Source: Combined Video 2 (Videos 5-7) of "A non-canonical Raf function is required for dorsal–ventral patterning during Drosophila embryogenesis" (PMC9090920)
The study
The authors examine a new mutation in the Drosophila Raf kinase gene, Raf926 (a 17-nucleotide deletion causing a frameshift and early stop), and ask what Raf does in patterning the early embryo.

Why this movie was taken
To follow the ventral side of living embryos from cellularization (before or around stage 5) into early gastrulation (stage 6 or 7). Imaging is brightfield, with no fluorescent marker. Layout: top left, a still grey oval diagram with a dashed line, unlabelled; top right, wild type (Video 5); bottom left, Raf926 (Video 6); bottom right, a bicoid, nanos, torsolike triple mutant, which lacks anterior-posterior patterning (Video 7). A white arrow marks a place on each embryo; its meaning is not stated. Each panel has its own clock in minutes, starting at 0.00; the clocks do not agree in the last frame (23.68 in Video 6, 9.76 in Video 7), so read each separately. Many frames are repeats. Scale bars 50 µm.

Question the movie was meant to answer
How does the ventral surface of each of the three embryos change, if at all, from cellularization into early gastrulation, and do the genotypes differ?

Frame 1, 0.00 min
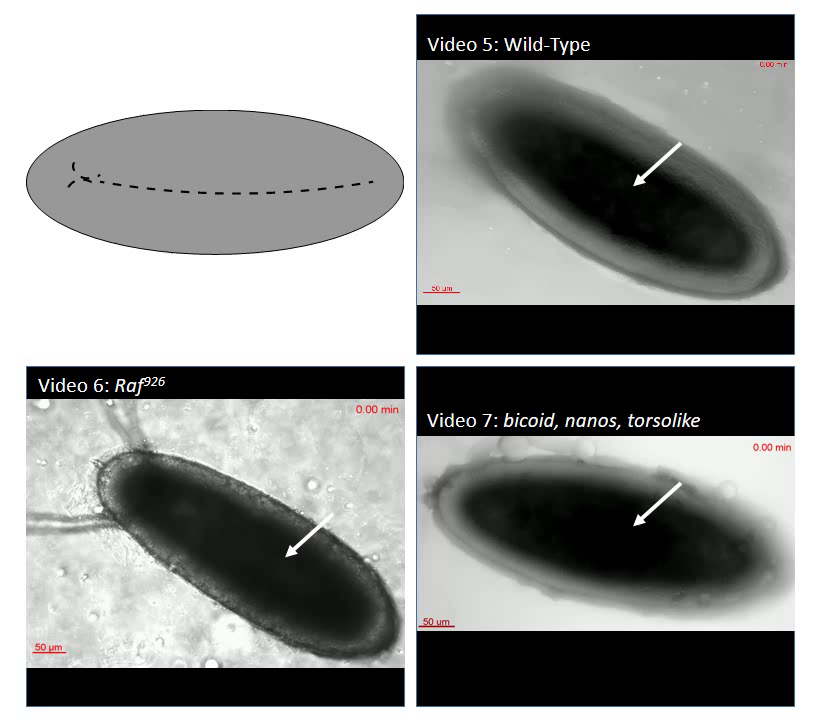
Each embryo is a blastoderm, a single peripheral layer of cells forming around a yolk core. During cellularization, membranes grow inward between the cortical nuclei. In wild type, a ventral Dorsal gradient then switches on twist and snail, and Fog/T48 signalling through Rho drives apical actomyosin to constrict the ventral cells, folding the mesoderm inward as the ventral furrow. Raf is best known here for relaying Torso receptor signals that pattern the two ends. The comparison therefore asks whether losing Raf function also affects ventral behaviour, and whether the triple mutant, which lacks anterior-posterior patterning but should keep dorsoventral cues, still folds.

None of the three embryos shows a furrow yet. In each, light-blocking yolk fills a smooth dark oval inside a paler cortical layer, with no line or indentation near the arrow, which probably marks the expected ventral midline. This fits a stage before gastrulation, though individual cell membranes cannot be resolved, so how far cellularization has gone is uncertain. The Raf926 embryo still carries two dorsal appendages of its eggshell, marking its anterior end. Its cortex looks thinner and grainier than wild type, but the retained chorion, focus or a slightly different stage could explain that, so I would not call it a phenotype.

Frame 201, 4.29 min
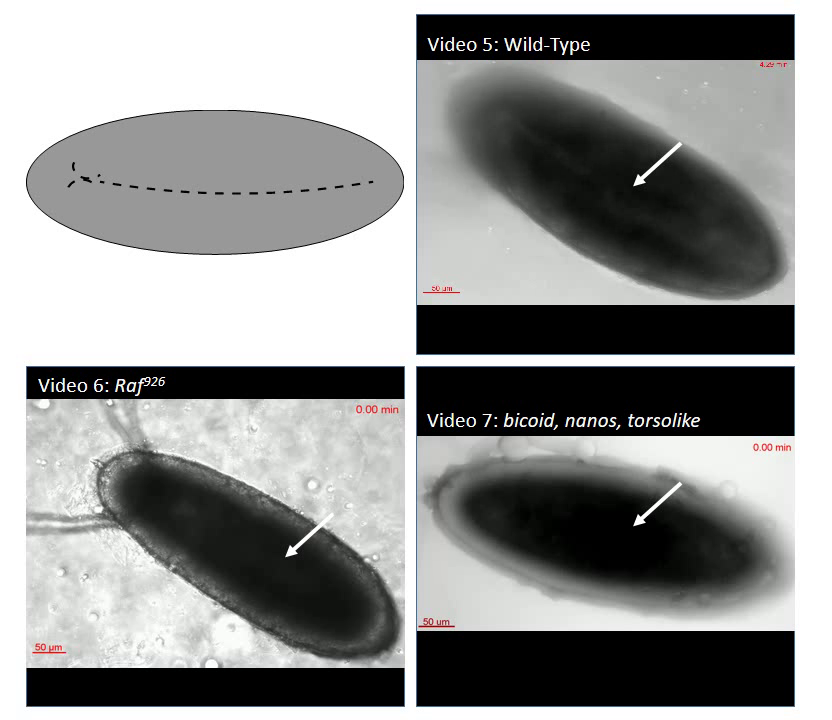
The wild-type embryo begins gastrulating: its ventral mesoderm cells appear to fold inward along the midline. For the first couple of minutes the blastoderm changes little. A broad, paler band then appears over the yolk along the long axis, and within about another minute it gives way to a narrow line running most of the embryo's length just beside the arrow tip, which supports reading the arrow as marking the ventral midline. Slow change followed by rapid narrowing fits apical constriction and then invagination as known from other work, although single cells are not resolved here.

By 4.29 min the line has faded to a faint streak, probably because the furrow lips are meeting as the mesoderm goes inside. The pale cortical rim also darkens and largely disappears; cell layer and yolk may be rearranging, but refocusing toward the ventral surface could cause this and the fading.

The Raf926 and triple-mutant clocks remain at 0.00, so their lack of a furrow says nothing about genotype yet.

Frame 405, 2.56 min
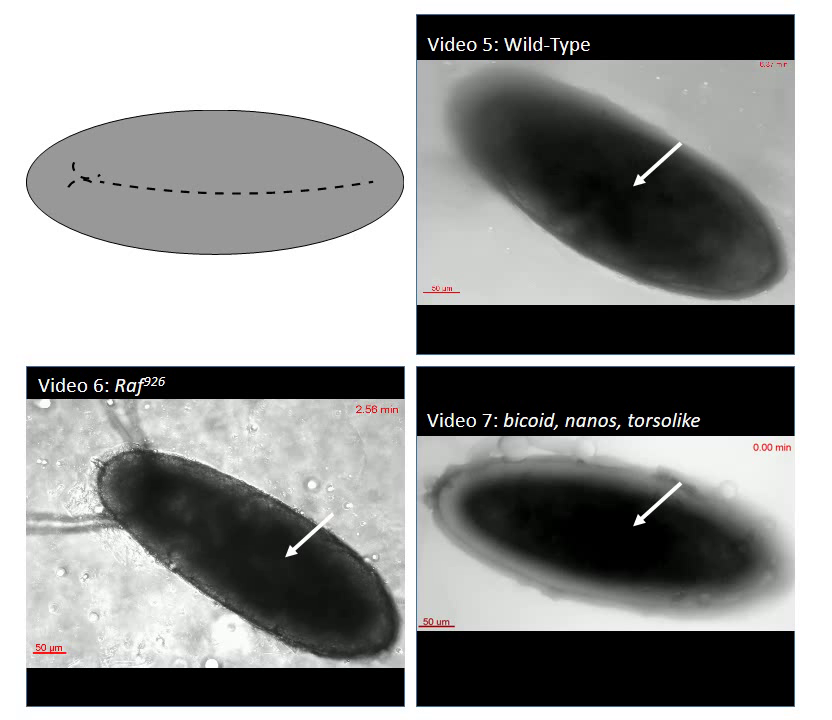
The wild-type embryo has probably internalized its mesoderm and now folds its surface a second time, across the body. The faint midline streak is gone by about 5.3 min, leaving no open groove beside the arrow; ventral lips sealing over the invaginated cells would explain this, though the surface is too dark to show the seam. From about 4.6 min a short pale cleft also cuts inward from one lateral margin and deepens until the clip stops at 6.37 min. It lies about 40% of the body length from one end; if that end is the head, as the forked end of the midline line suggests, this is probably the lateral part of the cephalic furrow, which forms around this time in wild type. A diffuse dark patch beside the cleft may be yolk pushed aside by the folding tissue, but that is a guess.

The Raf926 embryo now starts its own recording, and by 2.56 min it shows no furrow. Its pale cortical rim gradually narrows and darkens, while faint, irregular light patches appear over the yolk, mainly toward the anterior. These do not join into a midline band, so they more likely reflect yolk and cytoplasm shifting, or refocusing, than coordinated apical constriction. Wild type also changed little for its first couple of minutes, and the clocks are not stage-matched, so this is not yet evidence of failed folding. The triple mutant remains at 0.00.

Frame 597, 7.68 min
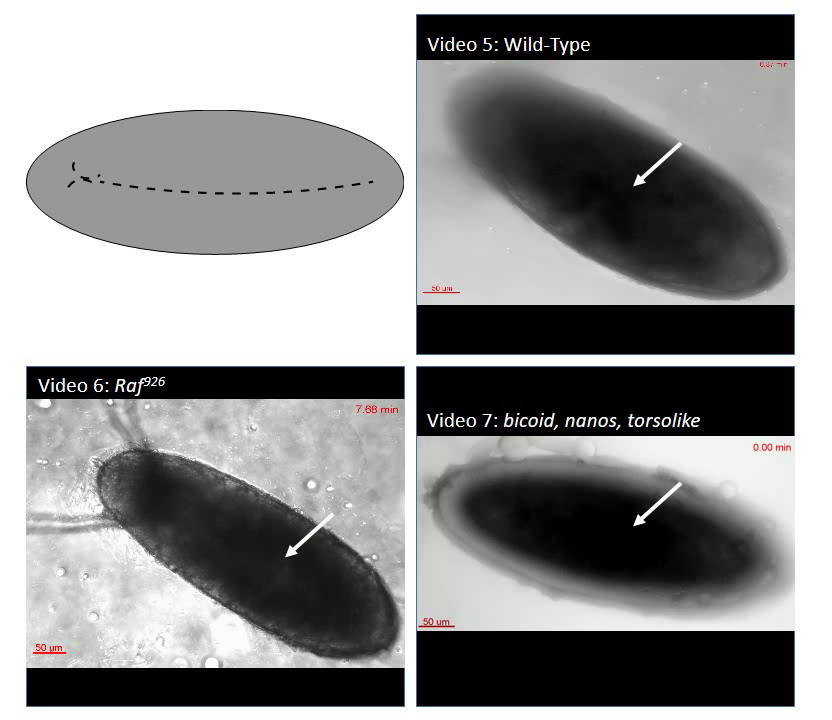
The Raf926 embryo is rearranging its contents at the anterior end but still shows no ventral fold. The opaque yolk progressively withdraws from the pole between the dorsal appendages, leaving a paler, grainy cap with a fairly sharp, roughly transverse boundary. The change is gradual and directional, so it looks like real displacement, probably yolk pushed rearward as anterior cells or cytoplasm fill the tip. Since Raf relays Torso signalling at the poles, altered terminal behaviour is a tempting guess, but nothing here ties the cap to lost Raf, and the boundary is not clearly a cephalic furrow.

Along the midline, the earlier light patches fade without joining into a band, which favours yolk or cytoplasm shifting over apical constriction. This embryo has now been followed longer than wild type's entire 6.4-minute clip, so an absent furrow becomes more suggestive, though later staging or a fold hidden by the dark yolk remains possible. The wild-type clip is held at its end, and the triple mutant has not started.

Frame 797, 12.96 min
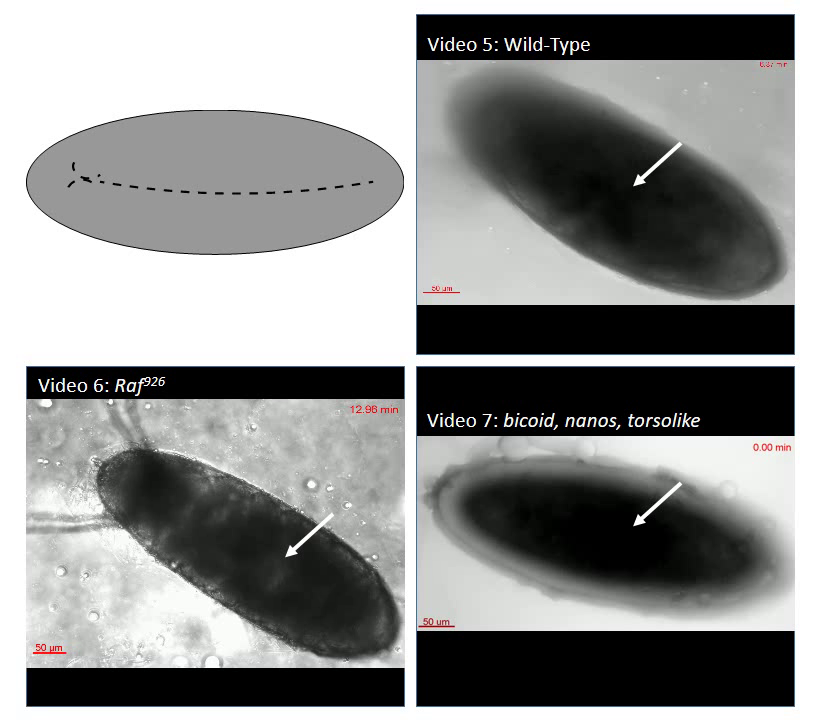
The Raf926 embryo begins to fold, but across its body axis rather than along the ventral midline. From about 9.4 min, diffuse lighter patches return over the yolk, mostly between the dense yolk near the anterior end and the arrow. By about 12.3 min a pale line starts to cross the embryo just behind the dense anterior yolk, and by 12.96 min one lateral margin dips inward where the line meets it, about 30% of the body length from the anterior end. A surface layer folding inward and pushing opaque yolk aside would produce both. The site is near the head-trunk boundary, so this could be a cephalic furrow; it could also be passive buckling, which appears there in embryos lacking that furrow (PMC12527943).

A faint short smear beyond the arrow tip also runs across the long axis. Nothing aligns into a lengthwise band that sharpens into a line, as happened within minutes in wild type. Organized mesoderm folding is therefore not evident by 12.96 min, although a shallow fold could be hidden and the embryo's stage is uncertain.

At the anterior end, the pale cap persists, but its boundary softens as the dense yolk behind it becomes a more isolated block. This weakens my earlier idea of steady rearward displacement. Wild type is held, and the triple mutant has not started.

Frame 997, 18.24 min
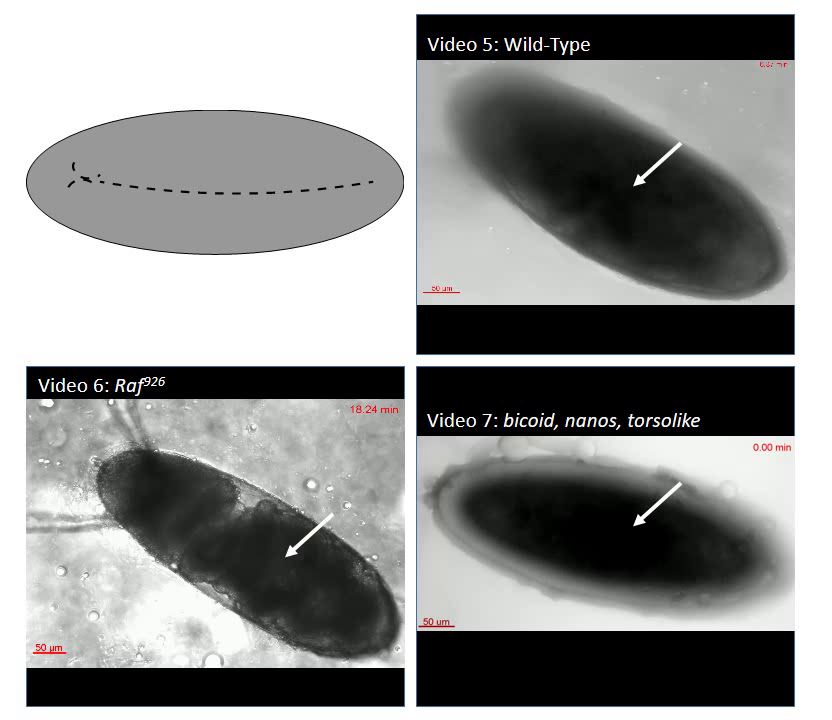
The Raf926 embryo replaces its first transverse fold with a deeper one farther back. The anterior dip, about 30% of the way along the body, peaks near 13 min and has nearly flattened by about 14.7 min. From about 14.2 min the same lateral margin dips again at about 44%, between the first site and the arrow, and by 18.24 min it is a notch roughly 40 µm deep between two rounded lobes, with a clear gap beneath the eggshell. Pale oblique bands cross the yolk between the two sites, and the opposite margin also pulls away at about mid-length, leaving a scalloped edge. This steady deepening is real tissue deformation, and some of the earlier light patches may have been its beginnings.

The first fold sat about where a cephalic furrow would, but its disappearance within minutes argues against a normal one; the second lies rather far back. Buckling fits both better. In cephalic furrow mutants, ectopic folds form and unfold quickly at variable positions (PMC12527948), and in terminal-system mutants the germband buckles when its posterior end cannot move dorsally (PMC4636290). Raf loss should block that terminal signal, so the second cause is plausible, but germband movement is not resolved here. Abnormal contraction or deterioration remains possible. No lengthwise ventral furrow appears. Wild type is held and the triple mutant has not started.

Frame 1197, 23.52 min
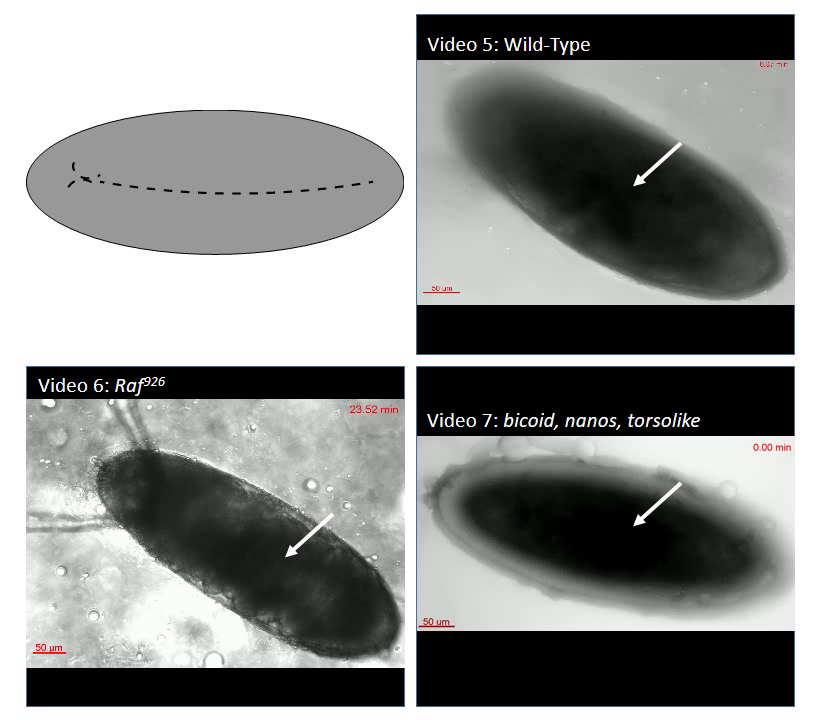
The Raf926 embryo widens its transverse fold and then undoes it. From 18.24 to about 21 min the notch deepens little further, to about 45 µm, but the clear space beneath the eggshell roughly doubles in area as the posterior lobe draws back and the gap spreads rearward past mid-length. Pale grainy material meanwhile loosens from the anterior side of the notch into that space. The tissue then moves outward again: the dip shallows after about 21.3 min, and by 23.52 min that margin is nearly smooth and the oblique pale bands have largely faded. The opposite margin stays scalloped, with its gaps now more posterior, so the tissue or yolk is probably still shifting.

This reversal further weakens a cephalic furrow reading. Temporary buckling, or a contraction that relaxes, fits better and could let yolk flow back outward. The fold may also have rolled out of profile, and abnormal contraction in a failing embryo, with the grainy material as shed cells or debris, is not excluded.

No lengthwise ventral furrow has appeared in nearly 24 minutes, which strengthens the contrast with wild type, though staging and opaque yolk still limit it. Wild type is held, and the triple mutant has not started.

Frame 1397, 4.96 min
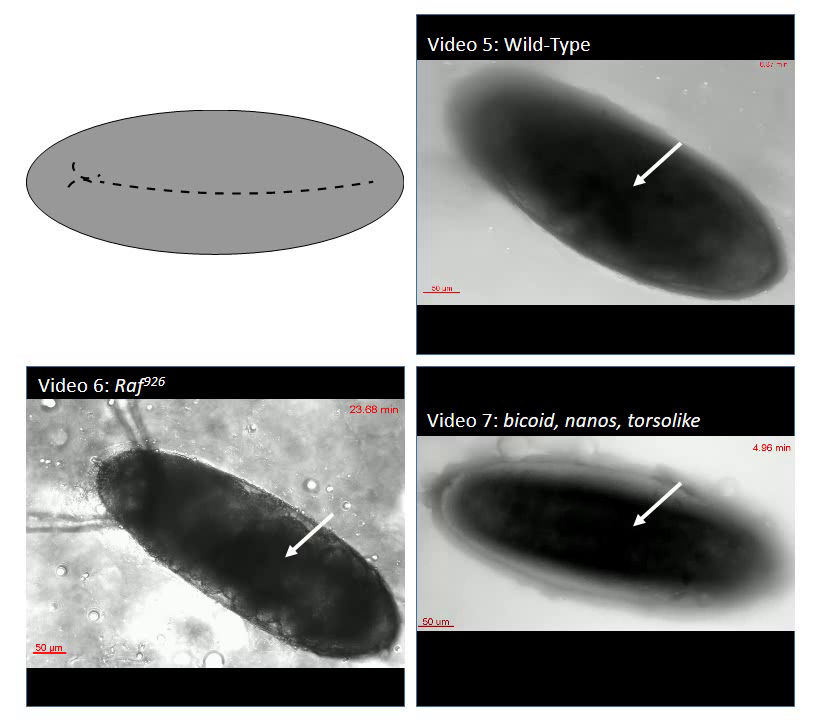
The triple-mutant embryo now starts its recording and is still unfolded at 4.96 min, though its ventral surface may be starting to organize. Little changes until about 3 min; then the pale cortical rim narrows and the dark interior reaches nearer the embryo's edge, most clearly between 4.00 and 4.96 min. Faint lighter streaks appear over the yolk, running roughly lengthwise on either side of a darker central strip. Early apical flattening or constriction of ventral cells could produce such an alignment, but no distinct midline line has formed, and a shift of focus toward the ventral surface could explain both changes.

This embryo is a useful control: without Torsolike, Torso should not be activated at the ends, so Raf should receive no terminal signal there. If it still folds, loss of Torso signalling alone would not readily explain the missing furrow in Raf926, whose recording has ended at 23.68 min without one visible. Wild type remains held.

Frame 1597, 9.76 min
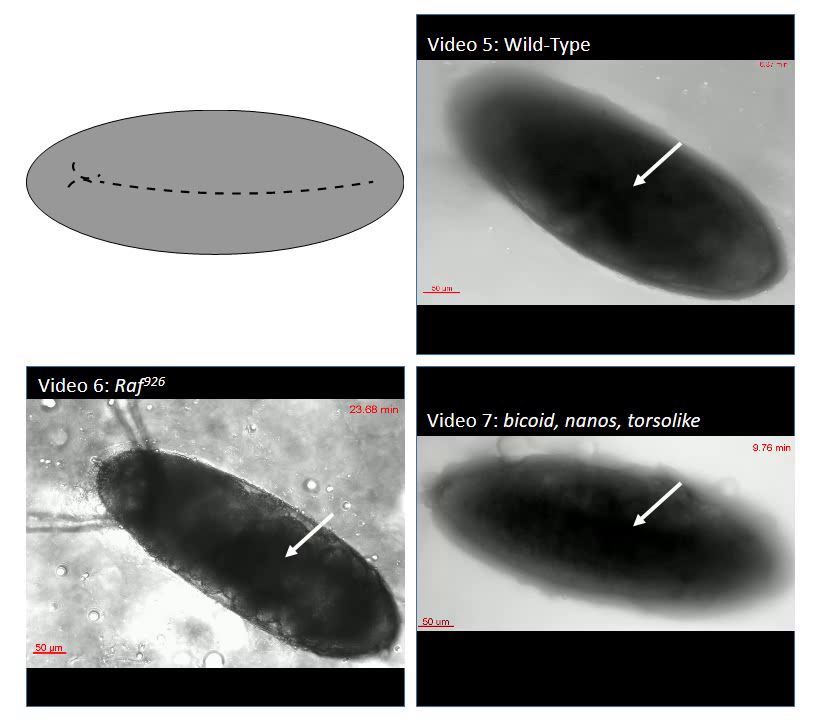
The triple-mutant embryo appears to fold its ventral mesoderm inward, much as wild type did. The two lighter streaks seen earlier draw toward the midline, and the darker strip between them lightens by about 6 min, leaving one broad pale band flanked by two dark strips. The band then narrows to a faint, uneven line beside the arrow by 7.52 min and is essentially gone by 8.48 min as the dark strips meet. Band, line and disappearance within about three minutes fit apical constriction, invagination and closure, so the streaks may have been the outer edges of the constricting region; cells are unresolved and focus may contribute to the fading. No transverse cleft appears at either margin, as expected without anterior-posterior patterning.

Dorsal, Twist and Snail patterning therefore probably works without anterior, posterior or terminal cues, in line with earlier work in which the same triple mutants keep their dorsoventral fates and internalize mesoderm (PMC4846315). This makes loss of Torso signalling alone a poor explanation for the missing furrow in Raf926. Raf may have a Torso-independent role in ventral patterning or folding, but mis-staging, poor health or a hidden furrow in that single embryo remain possible. The other two recordings are held.

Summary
In wild type, ventral Dorsal activates Twist and Snail. Fog/T48–Rho signalling then drives actomyosin to constrict the ventral cells apically, and the mesoderm folds inward; this is known from other work, as no cells or molecules are resolved here. All three embryos start unfolded. The wild-type embryo forms a pale lengthwise band after about 2 min. It narrows to a line beside the arrow by about 3.3 min, is faint at 4.29 min and gone by about 5.3 min, consistent with furrowing and closure. From about 4.6 min a lateral cleft, probably the cephalic furrow, deepens.

The Raf926 embryo shows no lengthwise sequence in 23.68 min. Its yolk clears from the anterior tip by 7.68 min. A shallow transverse fold appears about 30% of the way from the anterior end by 12.96 min and nearly flattens by 14.7 min, while a second, at about 44%, starts near 14.2 min and is roughly 40 µm deep at 18.24 min. Its gap widens until about 21 min and has mostly closed by 23.52 min.

The triple-mutant embryo repeats the wild-type midline sequence later on its clock: band by about 6.2 min, line by 7.52 min, gone by 8.48 min, without a transverse fold.

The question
The movie answers partly. The wild-type embryo (roughly 2–5 min) and the triple mutant (about 6–8.5 min) each appear to form a lengthwise ventral furrow that closes, whereas Raf926 forms none visible from 0.00 to 23.68 min and instead folds transversely, twice. The genotypes therefore appear to differ. Because the triple mutant folds without anterior-posterior or terminal cues, as also reported elsewhere (PMC4846315), loss of Torso signalling alone poorly explains the Raf926 result. This movie alone cannot separate failed patterning from failed contraction. Companion recordings of other embryos favour failed patterning: wild type shows a ventral stripe of nuclear Dorsal-GFP that folds in along the midline, whereas a Raf926 embryo shows only scattered spots and no such stripe, and a later Raf926 embryo lacks the mesodermal twist-GFP pattern. Raf may therefore act at or above Dorsal nuclear entry. However, there is one embryo per genotype here, the clocks are not stage-matched, the yolk is opaque, and Raf926's orientation, staging and health are uncertain.

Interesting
First, the Raf926 eggshell bears two separate dorsal appendages. EGFR signalling in follicle cells, which acts through Ras–Raf, specifies these and also restricts pipe, the start of embryonic dorsoventral polarity (PMC3621409). Eggshell patterning was probably largely normal, so any ventral defect more likely arose in the germline or embryo; the study's germline Raf knockouts, described as giving dorsalized cuticles, agree. I am moderately confident. Supplying active Spätzle or active Toll to Raf926 embryos, then staining Dorsal and Twist, would show where the pathway is blocked.

Second, the Raf926 transverse folds reverse within minutes. Two older Raf926 embryos in a companion movie also constrict transversely, and one of them smooths out again, so this is probably not peculiar to one embryo. Buckling of an ectoderm that cannot fold ventrally or extend normally, a transient contraction, or deterioration could each cause it. Light-sheet imaging of membranes and myosin, with laser cuts and viability scoring, could distinguish these.

Third, the triple mutant's furrow line is faint and uneven, though its band-to-closure sequence is about as quick as wild type's. Maternal torso-like, but not torso, has been reported as needed for ventral furrow formation (reviewed in PMC6777369), so constriction might be less coordinated even though the furrow closes. Confidence is low, because focus could explain it. Imaging apical myosin in torsolike single mutants and triple mutants, across many embryos, would test this.

